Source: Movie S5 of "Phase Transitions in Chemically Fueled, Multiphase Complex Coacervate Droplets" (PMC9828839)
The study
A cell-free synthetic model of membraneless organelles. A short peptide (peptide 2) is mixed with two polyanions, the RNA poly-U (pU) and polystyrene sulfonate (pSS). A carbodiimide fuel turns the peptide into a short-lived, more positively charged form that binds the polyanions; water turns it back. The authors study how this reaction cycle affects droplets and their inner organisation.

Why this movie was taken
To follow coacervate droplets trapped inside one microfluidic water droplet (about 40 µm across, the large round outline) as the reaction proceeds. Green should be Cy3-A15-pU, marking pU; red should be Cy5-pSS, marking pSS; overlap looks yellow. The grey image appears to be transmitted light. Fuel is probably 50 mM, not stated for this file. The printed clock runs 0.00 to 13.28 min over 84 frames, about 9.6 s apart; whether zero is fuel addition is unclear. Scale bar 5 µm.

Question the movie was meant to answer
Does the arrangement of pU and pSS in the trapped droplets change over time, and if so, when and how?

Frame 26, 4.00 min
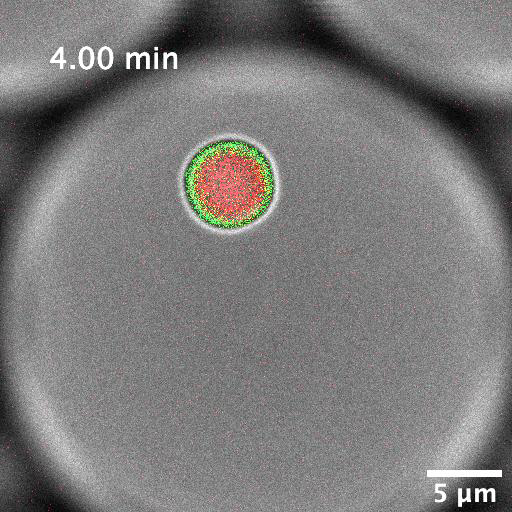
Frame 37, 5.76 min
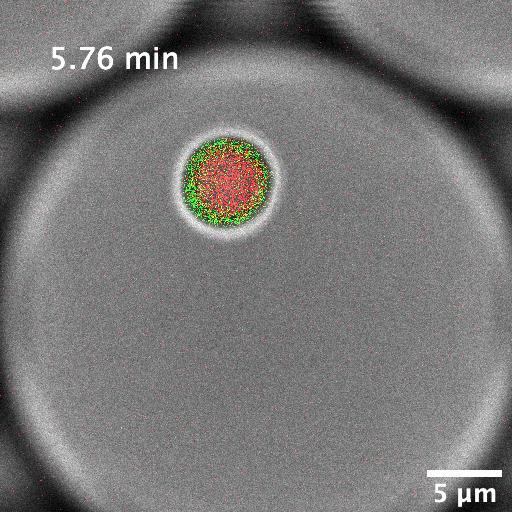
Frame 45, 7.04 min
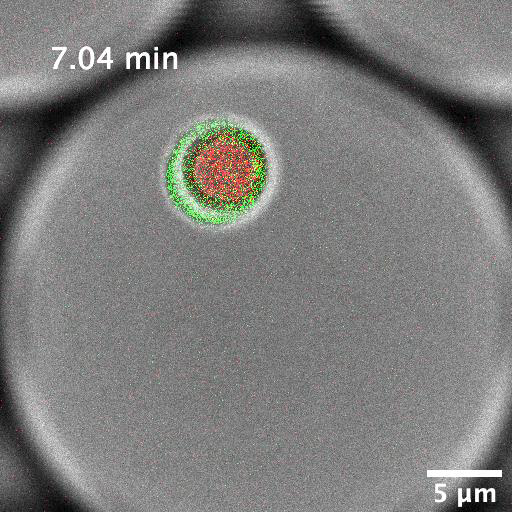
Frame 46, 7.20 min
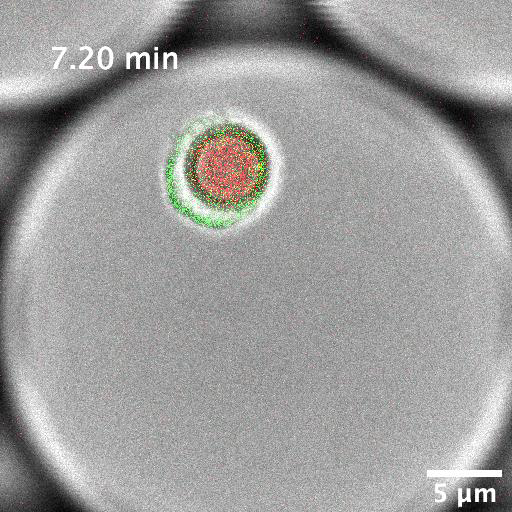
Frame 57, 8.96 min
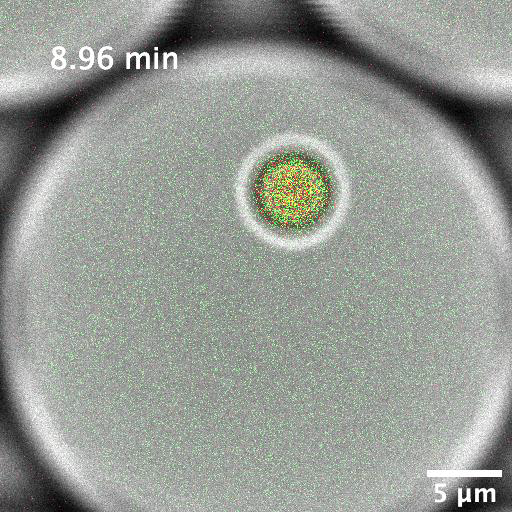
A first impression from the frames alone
Lopsided shell precedes failure by over a minute, and the thick side is the side that leaves. Frames: the shell is roughly even at 4.00 min and thicker on one side by about 5 min. From 6.40 to 7.04 min the pU cap forms broadly on that side, while some pU stays against the core on the far side. Established knowledge: erosion by dissolution should expose the thin side first, whereas dewetting collects the outer liquid on one side. Inference: this is a slow wetting transition from complete engulfing towards a partial, Janus-like arrangement, ending in detachment. The early asymmetry could predict the time and side of failure.

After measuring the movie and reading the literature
RNA shell tends to lift from thicker side
In these fuel-driven droplets the outer RNA layer is off-centre for minutes before it comes off, and in one bulk movie it later lifted within 60 degrees of its earlier thick side in 13 of 23 measurable droplets, better than the one third expected by chance but far from a reliable forecast; why is not settled.

The droplet has a pSS core in a pU shell. The first reader saw the shell turn lopsided over a minute before it came off, with the thick side leaving, and read this as slow dewetting. The decisive tests, z-stacks and contact angles at known activated peptide, do not exist in these data, so the cause is untested.

The lopsidedness is real. Fits to the core and two outer outlines put the core about 0.2 um off-centre in frames 29-39, with the shell thicker on the left, and the cap lifts to the left. But the shell was equally off-centre in frames 6-14 with its thick side on the right, and it was already uneven at 4.00 min. The thick side turned slowly round the droplet. One droplet therefore cannot show prediction. Part of the sudden bright cap at frame 44 is a jump in display range.

Bulk movie s001, which matches Movie S4, allows a population test. About 45 s ahead, 13 of 23 droplets later lifted within 60 degrees of their thick side, where a third is expected; 4 of 23 lifted from the opposite side. About 1.8 min ahead it was 9 of 15, with 3 opposite. The correlation beats shuffled droplets, disappears after shell loss, and survives neighbour regression, but isolated droplets were too few to confirm it (5 and 7, with the second no better than its null). This is a bias in one crowded movie, not a forecast.

On mechanism the evidence is divided. Absolute asymmetry does not clearly grow; relative asymmetry rises because the shell thins, and direction memory weakens toward failure. That speaks against a slow minute-long wetting change. At detachment the leaving side usually shows a wide pU plateau, a swollen lobe. A few large lobes look hollow, which led me to suspect a blister like the vacuoles known in poly-U droplets. The count did not support it: opposite-side controls were as high or higher, and with neighbouring cores excluded only 3 of 11 leaving sides at frame 94 had a gap. I therefore favour the plain account, swelling of an already eccentric shell, at about even odds, with late dewetting not excluded.

The paper reports that the shell swells, detaches and fragments, and its Figures 2e,g and S8a show off-centre cores and one-sided loss. It does not relate earlier thickness to the side of loss. That modest link, in one pU/pSS system, is all that remains as new.

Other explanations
1) Slow dewetting to a Janus-like partial arrangement (first reader), about 27%. For: solid swollen lobe on one side in most droplets (plateau profile) with a thin far side. Against: asymmetry from the start; absolute asymmetry does not clearly grow; direction memory over 24 s falls from 0.73 to 0.40-0.44 instead of locking; some pU stays on the far side. Not excluded. 2) Hollow blister or vacuole inside thick pU, about 15%. For: a few large lobes look like a thin green rim round a darker space; the same laboratory saw vacuoles in decaying poly-U droplets, and larger pSS droplets hollow sooner. Against: a first count (12/26 leaving sides at frame 94) also flagged 5/26 opposite sides, and a stricter rule flagged MORE opposite sides (19/26 against 13/26), so neighbours contaminate it; excluding sectors with another core leaves 3/11 at frame 94, 2/11 at frame 96, 12/19 only at frame 98 when the shell is already breaking up, with opposite sides again as high (4/6, 5/7, 6/8). 3) Neighbour crowding in s001, about 5%: lifting side points away from neighbours (cosine -0.42, a check, partly a masking bias), but the partial test stays positive and the main droplet is alone. 4) Focus, tilt, colour or motion artefact, about 3%: no z data; but the direction turns, two outlines agree, and step-offset cosine is 0.01 (n=985).

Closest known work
Nearest is the source, PMC9828839 (opened): same movies, swelling, one-sided detachment and fragments; left as new is only that earlier shell eccentricity biases the lifting side. PMC7560875 (opened in passages): decaying poly-U droplets form vacuoles, swell, protrude and fragment; no core-shell. PMC10582082 (opened in passages): larger active pSS droplets become hollow sooner; no pU shell or detachment. PMC12232295 (opened in passages): core-shell coacervates become partially wetted through an interfacial protein; different trigger, stable end state. PMC6189964 (opened in passages): double-emulsion dewetting theory; no reaction.

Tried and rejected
Hollow-blister claim: proposed after checks, then withdrawn as the main reading after its opposite-side controls failed. Isolated droplets: too few and inconsistent (n=5 cosine 0.87; n=7 cosine 0.38 with null 0.39). Mostly clear rings: n=4-9, cosine 0.13-0.82, not decisive. Threshold centroid offsets replaced by circle fits; after frame 41 the transmitted-light edge follows the core and was not used. Fragmented tracks relinked with gaps; abnormal s001 frame 103 lies outside the reference window. Transmitted light hides green behind the cap, so the lobe interior in the main movie is not readable. Prediction of failure TIME was not tested. Literature searches on eccentric shells found nothing closer.

